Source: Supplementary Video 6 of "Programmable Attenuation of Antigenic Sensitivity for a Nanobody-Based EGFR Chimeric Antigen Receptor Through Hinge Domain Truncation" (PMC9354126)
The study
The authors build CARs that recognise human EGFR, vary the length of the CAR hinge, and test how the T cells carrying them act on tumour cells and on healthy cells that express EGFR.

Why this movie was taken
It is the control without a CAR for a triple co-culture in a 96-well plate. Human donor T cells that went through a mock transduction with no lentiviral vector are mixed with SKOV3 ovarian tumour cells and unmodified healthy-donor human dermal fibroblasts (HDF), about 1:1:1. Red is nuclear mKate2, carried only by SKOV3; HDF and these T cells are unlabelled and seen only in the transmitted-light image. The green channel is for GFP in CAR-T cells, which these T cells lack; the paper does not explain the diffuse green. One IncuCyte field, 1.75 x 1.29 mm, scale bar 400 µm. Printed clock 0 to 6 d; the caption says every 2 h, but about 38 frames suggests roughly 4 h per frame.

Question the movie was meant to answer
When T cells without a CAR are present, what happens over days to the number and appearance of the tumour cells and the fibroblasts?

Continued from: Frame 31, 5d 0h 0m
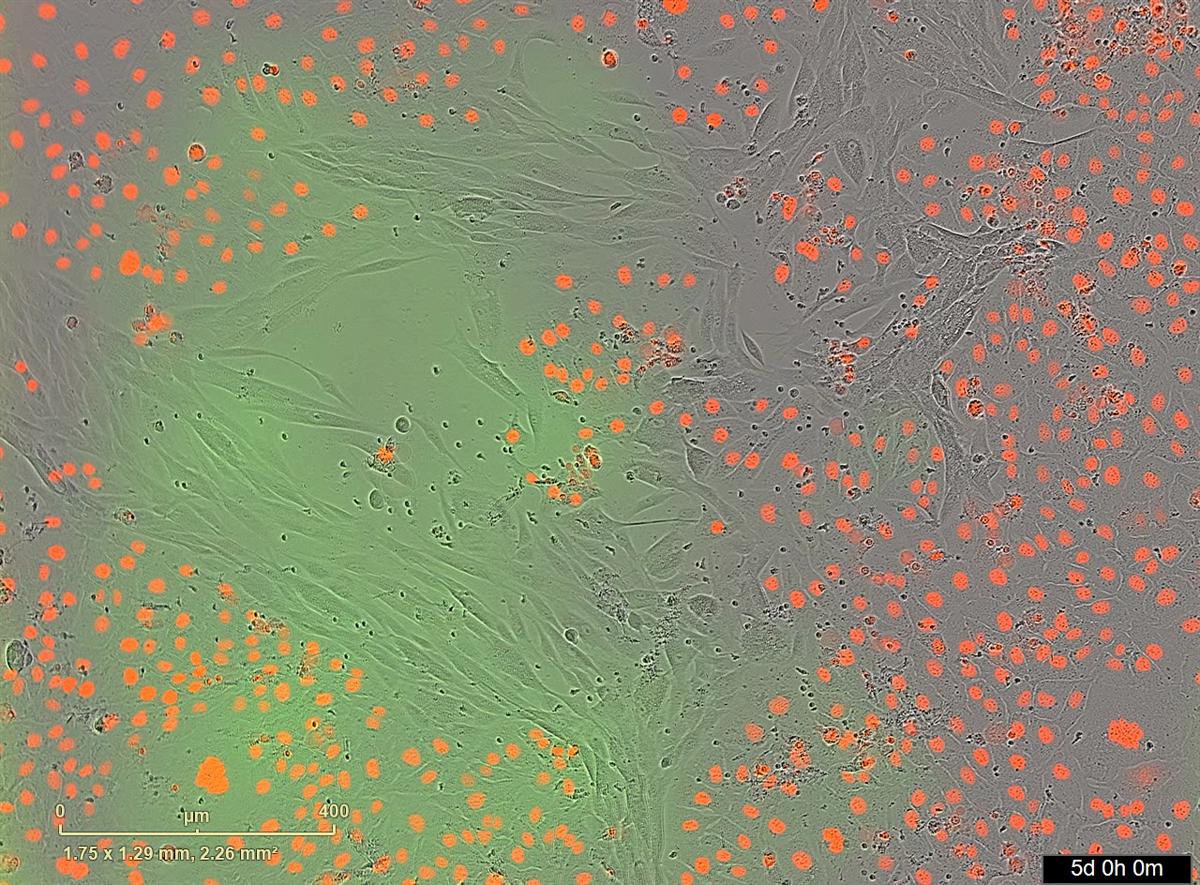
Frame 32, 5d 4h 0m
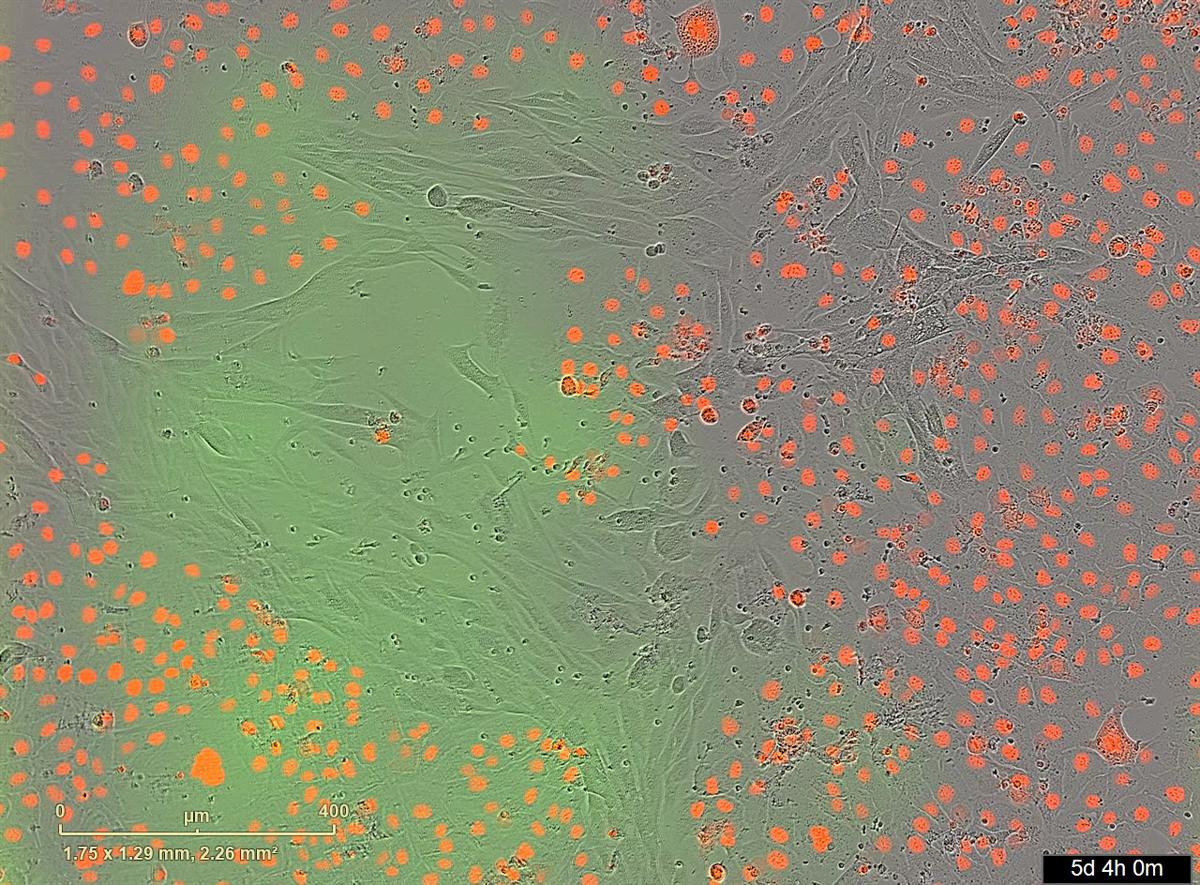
SKOV3 death in the right-hand sheet now includes its oldest oddity, the giant cell with the lobed nucleus. It has pulled in to an angular, granular body with mKate2 throughout, leaving bare surface beside it. Nuclear rupture and dying contraction fit this best, because a mitotic cell usually rounds up smoothly; a failing mitotic entry remains possible. A second giant at the top edge looks similar, while the lower-left giant keeps a sharp nucleus, so polyploidy probably predisposes to death without fixing its timing. Several normal-sized sheet cells also turn granular with leaked mKate2. No T-cell swarm accompanies them.

Most sheet nuclei stay intact. A few smooth, rounded cells near the ring-shaped clone and at the sheet's edge may be entering mitosis. The lower heap tightens again.

Fibroblasts remain spread, and a large round unlabelled cell has appeared among the upper ones, possibly one dividing. The strand's lower tip withdraws by roughly 80 µm, so its extension into the sheet was partly reversible.

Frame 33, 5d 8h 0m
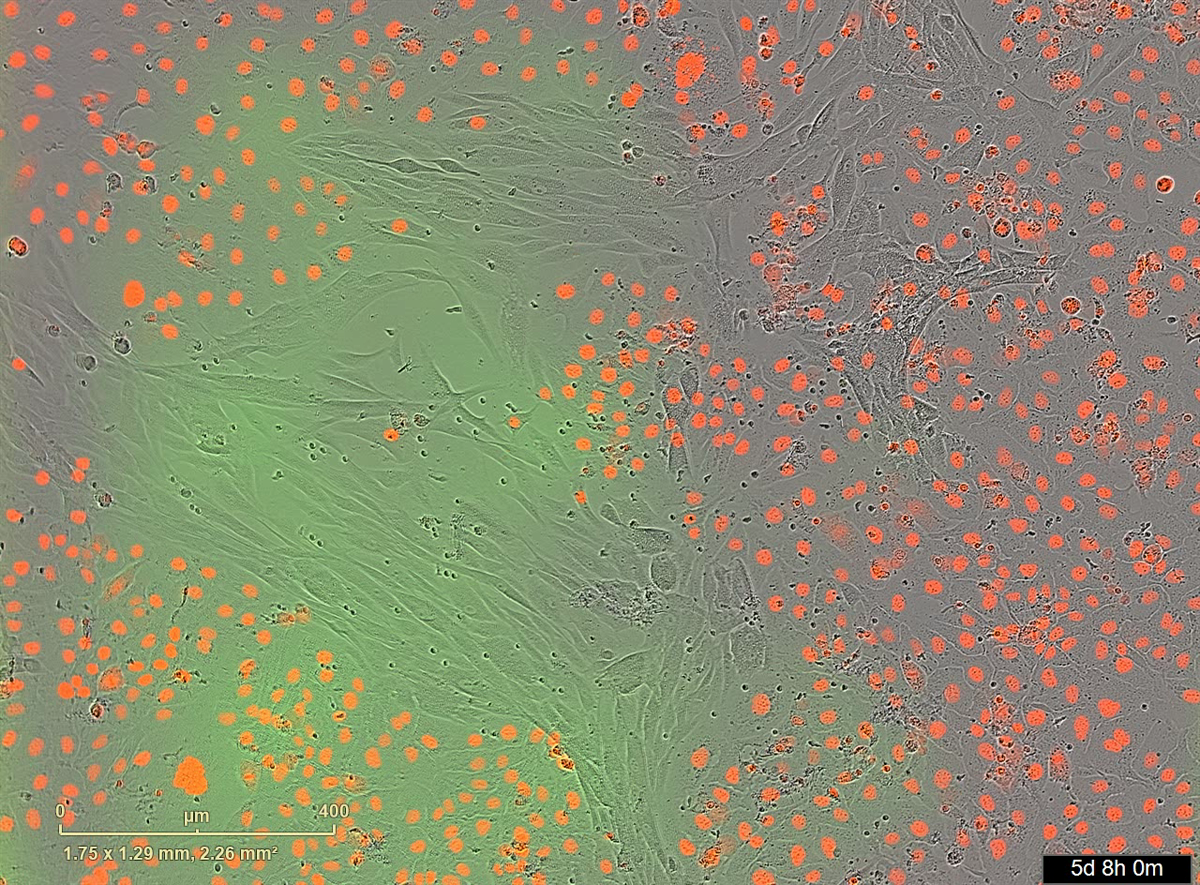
SKOV3 giants that looked doomed have come through their crisis, so the last note's dying reading was probably wrong. Where the angular lobed cell stood in the right-hand sheet, several large, sharp nuclei now lie close together, one notched and one double, and the bare gap is covered. Aberrant, perhaps multipolar, division fits best. The top-edge giant again has one big, compact nucleus, suggesting mitotic slippage or failed cytokinesis. The lower-left giant stays undivided.

Ordinary divisions are also finishing: the smooth, rounded cells around the ring-shaped clone have given way to flattened nuclei, and that clone is denser. New rounded cells appear, including one near the right edge.

Death continues in parallel, with new diffuse mKate2 patches and granular bodies in the sheet, still without T-cell swarming.

Fibroblasts are probably proliferating too: where the round unlabelled cell sat, two thick spindles now lie end to end within the stream, as expected of daughters respreading along aligned neighbours.

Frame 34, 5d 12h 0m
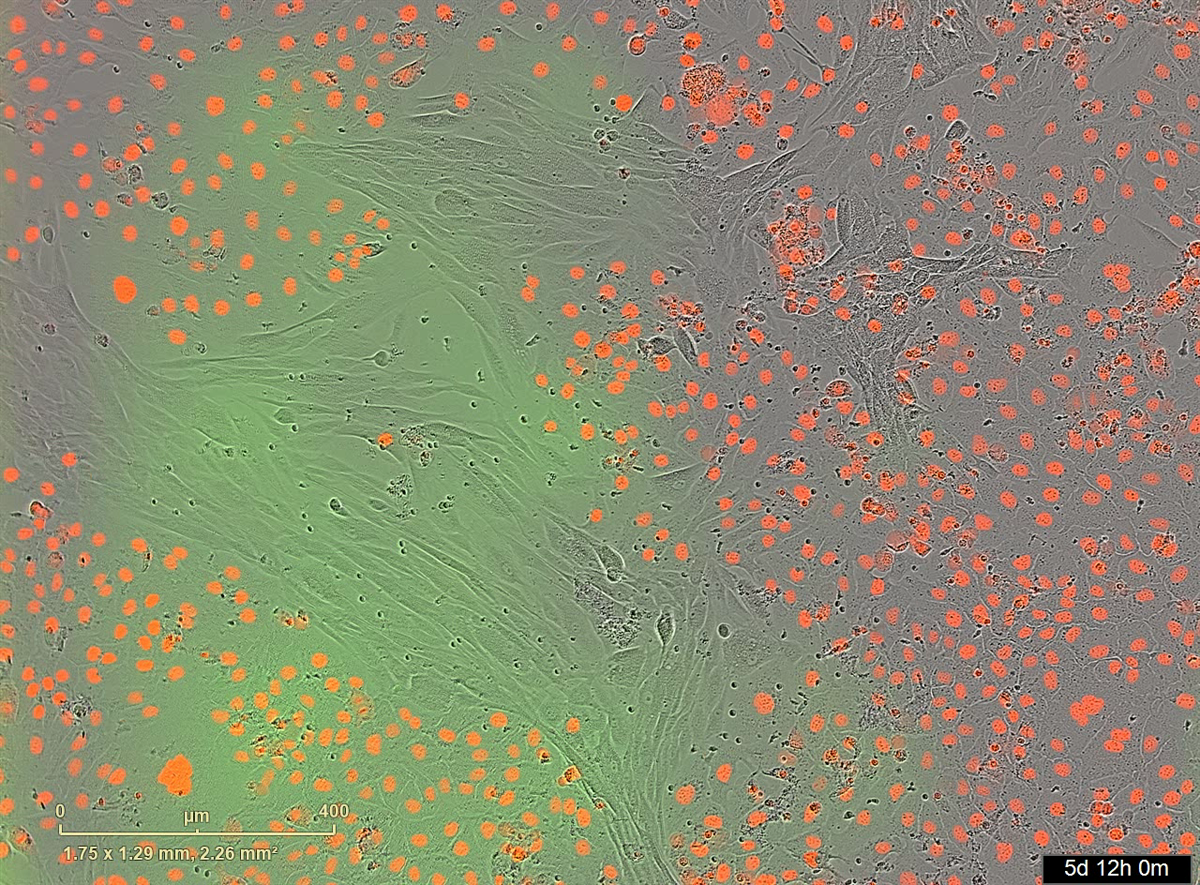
SKOV3 growth and failure still run side by side, and the enlarged cells are splitting in outcome. The top-edge giant lost its compact nucleus and is now a swollen, granular body beside a diffuse mKate2 patch, so the recovery in the last note was at best temporary; a failing second mitosis or death both fit. In the right-hand sheet, the separate nuclei left by the lobed giant have gathered into two lobed groups roughly 65 µm apart. They are either two abnormal, multinucleated daughters or one cell still holding both; no clear border between them settles it. The lower-left giant remains undivided.

Ordinary division continues: the rounded cells near the right and left edges have given way to nearby nuclei, and the upper-left colony's tip gains several small, close ones, probably daughters.

Along the sheet's upper part, scattered granular tumour cells are drawn into a tight clump. Fibroblasts beside it have taut, curved edges, so their contraction probably helps, although dying cells may also be shrinking together. The presumed fibroblast daughters have spread and apparently parted. T cells still form no swarm.

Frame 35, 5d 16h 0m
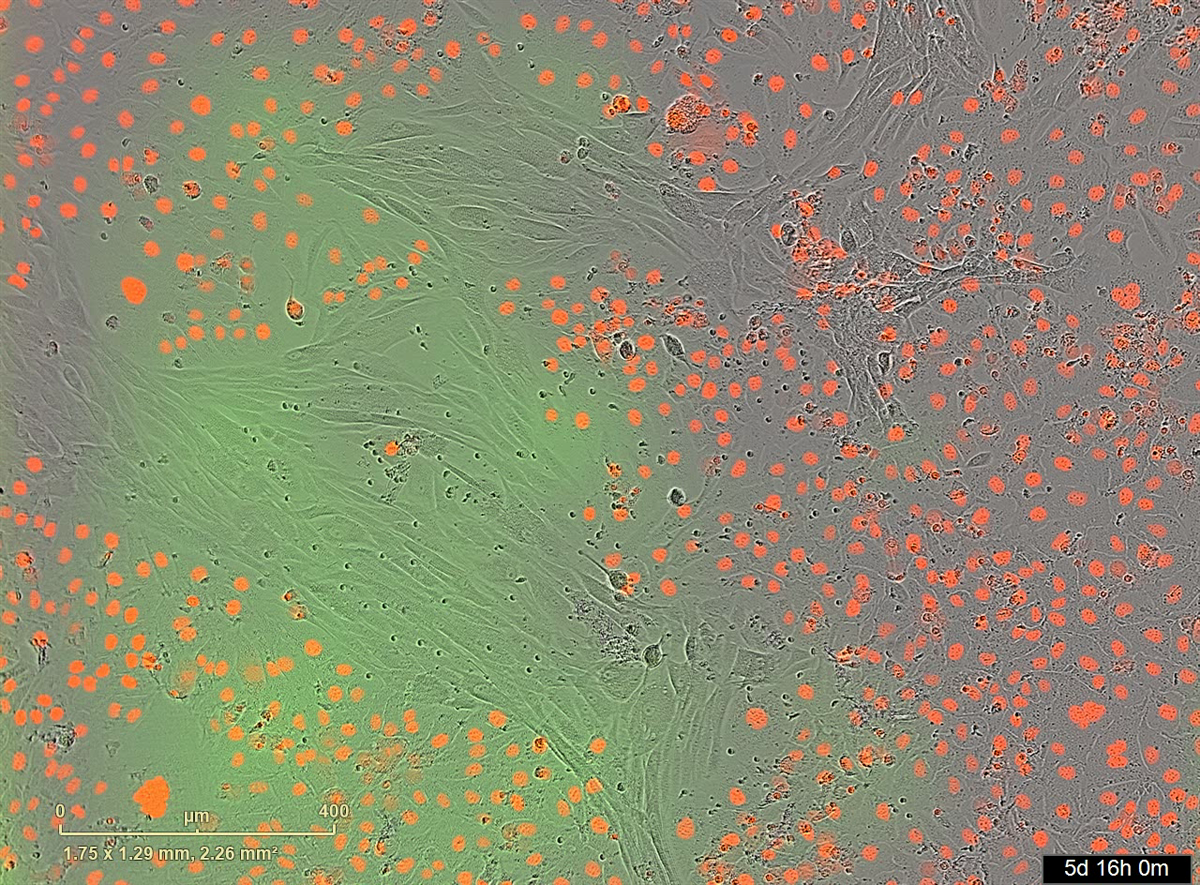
Fibroblasts are probably contracting and dragging dying SKOV3 material onto their strand. The tight granular clump beside the upper sheet has been drawn out along the strand within 4 h, and the broad fibroblast faces next to it have narrowed. The smooth, curved gap edges remain, consistent with sustained actomyosin tension, and a thick unlabelled cell in the lower part of the strand is probably a fibroblast pulling in or rounding.

Among the abnormal cells, the top-edge giant stays granular, smaller and beside its diffuse mKate2, which now favours death over a second mitosis. The lobed giant's remaining nuclei stay clustered, supporting multinucleation, and the lower-left giant is still undivided.

Most SKOV3 nuclei remain intact. The small, close nuclei at the upper-left colony's tip have spread apart, as expected of settling daughters. Elsewhere, granular foci enlarge near the right edge, and hazy mKate2 appears in the lower-left colony. Small round bodies, probably T cells, gather loosely near the ring-shaped clone, but without swarming.

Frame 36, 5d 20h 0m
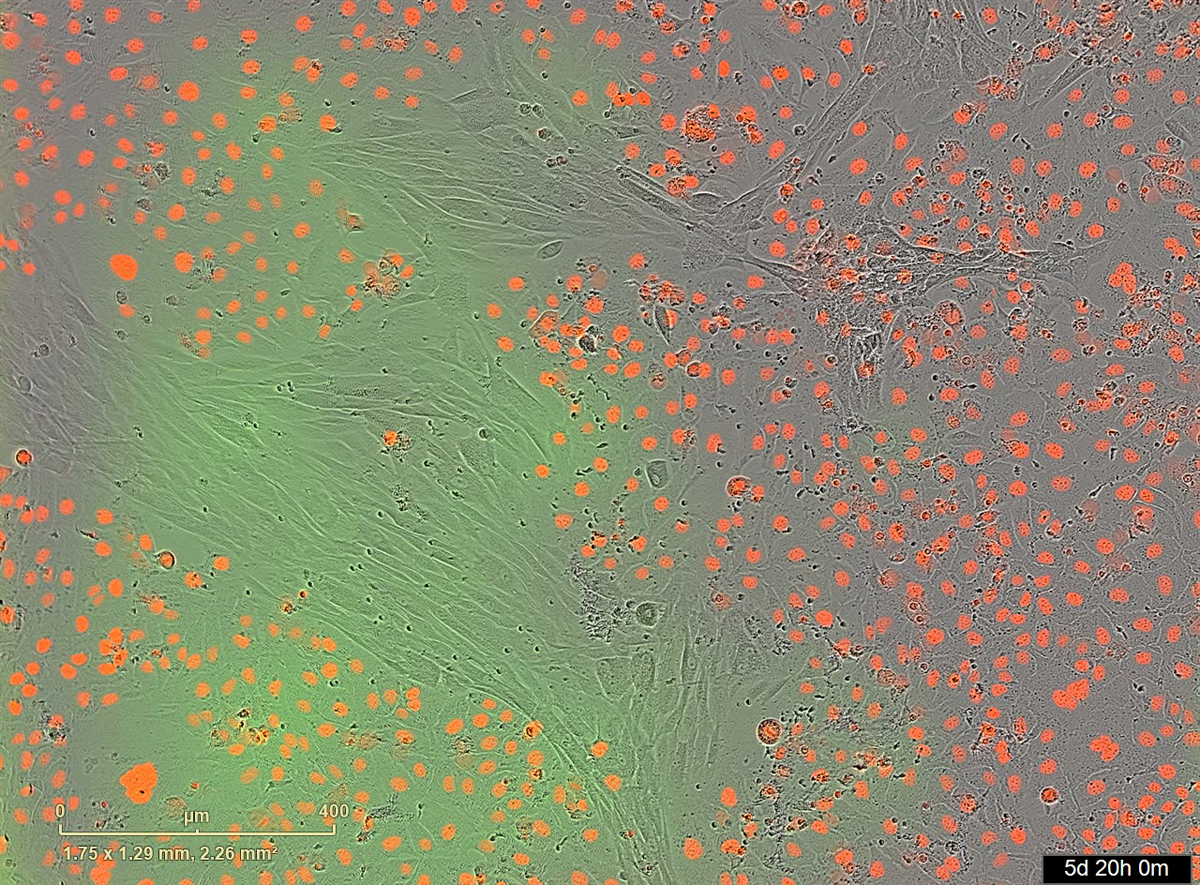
SKOV3 cells are entering mitosis again beside the CAR-less T cells, yet their number has almost stopped rising: intact nuclei change by only about 1% from 5d 12h, so division is now nearly balanced by loss. At least four smooth, round tumour cells have newly appeared: two on the left, one at the sheet's inner edge, and a very large one at the lower heap. The large one lies near where a big flat nucleus was, and mKate2 now fills it, fitting nuclear-envelope breakdown; whether it divides remains open.

The upper-left colony's tip has instead drawn into a granular clump with hazy mKate2. At least some of the presumed daughters there are therefore probably dying, and the last note's "settling" was premature. The top-edge giant stays granular as its neighbouring diffuse patch fades, again favouring death. The lobed nuclei remain clustered and the lower-left giant remains undivided, supporting persistent polyploidy.

Fibroblasts stay spread and aligned. The strand's lower end bunches into a shorter knot, probably through contraction. Fewer rounded unlabelled cells lie along the lower stream, so some may have divided or respread. T cells still form no swarm.

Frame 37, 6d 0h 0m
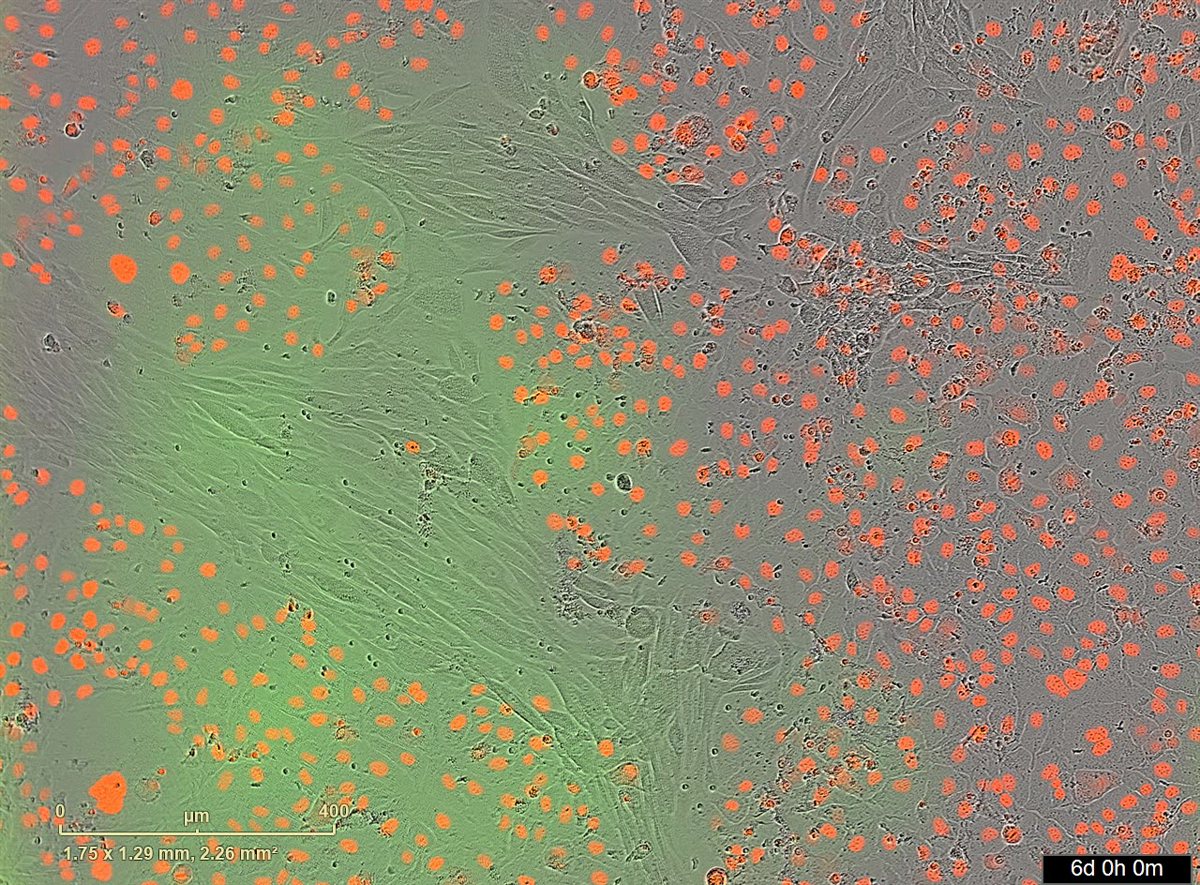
SKOV3 cells end the six days still dividing beside the CAR-less T cells. The very large rounded cell at the lower heap is gone, leaving two separate nuclei nearby, so it probably divided. The rounded cell in the left-hand colony has likewise given way to small, close nuclei. In the right-hand sheet, new rounded cells with a central bar suggest metaphase, while flatter cells with diffuse mKate2 could be entering mitosis or losing nuclear integrity. The lobed and lower-left giants persist; the top-edge giant remains granular, probably dying.

Fibroblasts stay spread in dense, aligned streams. Their taut diagonal strand has broadened and partly disappeared, suggesting release of tension or detachment, and the dying SKOV3 material on it lies looser.

Overall, intact tumour nuclei rose about thirteenfold, from roughly 50 to 670, and fibroblasts persisted. Growth slowed, though: numbers rose about 70% during the fourth day but under 20% in the last 24 h, while small mKate2-positive fragments and granular bodies became several-fold more common. T cells never visibly swarmed, so any donor-mismatch killing was too weak to contain either target; crowding, mitotic failure or used-up medium could explain the slowing.

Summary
SKOV3 tumour cells and dermal fibroblasts filled the same surface over six days, beside T cells whose only targeting machinery was their native receptors. At the start, about 50 mKate2-positive tumour cells sat among stretched fibroblasts. Tumour cells divided modestly to 20 h, then doubled about every 30 to 35 h until about 4d 12h, with daughters staying close and building clones. By 3d 12h these were colonies with a sheet at the right. Immigration probably added to that sheet, which reached neighbouring clones from 3d 16h and had absorbed the central ones by about 5 d. Fibroblasts spread, probably divided, and aligned into dense streams between the colonies.

Tumour-cell death was scattered early and became more conspicuous from 4d 4h, when small clones rounded up and lost sharp mKate2 nuclei; granular foci later spread through the sheet. Division continued to 6 d and outpaced loss, but only narrowly by the end: nuclei rose by under 20% in the last 24 h. The presumed T cells stayed small and dispersed, without visible swarming or activation clusters.

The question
With CAR-less T cells present, intact tumour nuclei rose about thirteenfold, from roughly 50 to 670, and most stayed well spread. Fibroblasts persisted, became denser and aligned, with no visible widespread loss. Compare 0d 0h, 3d 12h and 6d 0h; 4d 8h and 5d 4h show the late death.

The companion CAR-T movies look very different. With the 45CD8h-hinge CAR, tumour nuclei almost vanish by 4 d, fibroblasts are lost, and small cells multiply into large clusters. With the 22CD8h hinge, nearly all tumour nuclei are lost by 6 d while fibroblasts remain. So the growth seen here is what these targets do when no CAR engages them.

The movie answers clearly for the tumour population's net growth, and partly for the rest. Unlabelled fibroblasts cannot be counted reliably, and T cells are identified only by size and shape, so their viability is unknown. Compact unlabelled bodies, debris included, about doubled by 2 d and then held nearly level. With one field and no well lacking T cells, weak allogeneic killing or slowed growth cannot be excluded; the late slowing could also come from crowding or used-up medium.

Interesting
1. Giant SKOV3 cells differ in fate. The lower-left one starts with a nucleus about twice the usual area, fails to divide at 1d 8h and again at 2d 16h, then grows without dividing to 6 d, its nucleus ending at about 2,400 µm², some seven times the typical one. The lobed giant apparently divided abnormally into two lobed nuclear groups, and the top-edge giant probably died. In ovarian carcinoma organoids, giant cells form by similar routes, including nuclear division without cytokinesis (PMC9957731). Fairly confident about failed division, less about ploidy. Test with a chromatin and cell-cycle reporter, tracking, and DNA-content measurement.

2. Death strikes neighbours together. Three small clones began to fail between 4d 4h and 4d 8h, while a nearby clone kept growing. Inherited stress, local factors or T-cell contacts could explain it. The clustering is clear, the cause unknown. Test with lineage tracking, caspase and T-cell labels, and wells without T cells.

3. Fibroblasts seem to haul debris and dying tumour cells, drawing a clump along their strand by 5d 16h. This could clear remains or shape tumour boundaries. Moderately confident about traction; engulfment is a guess. Test with labelled fibroblasts, a pH-sensitive debris dye, and myosin inhibition.

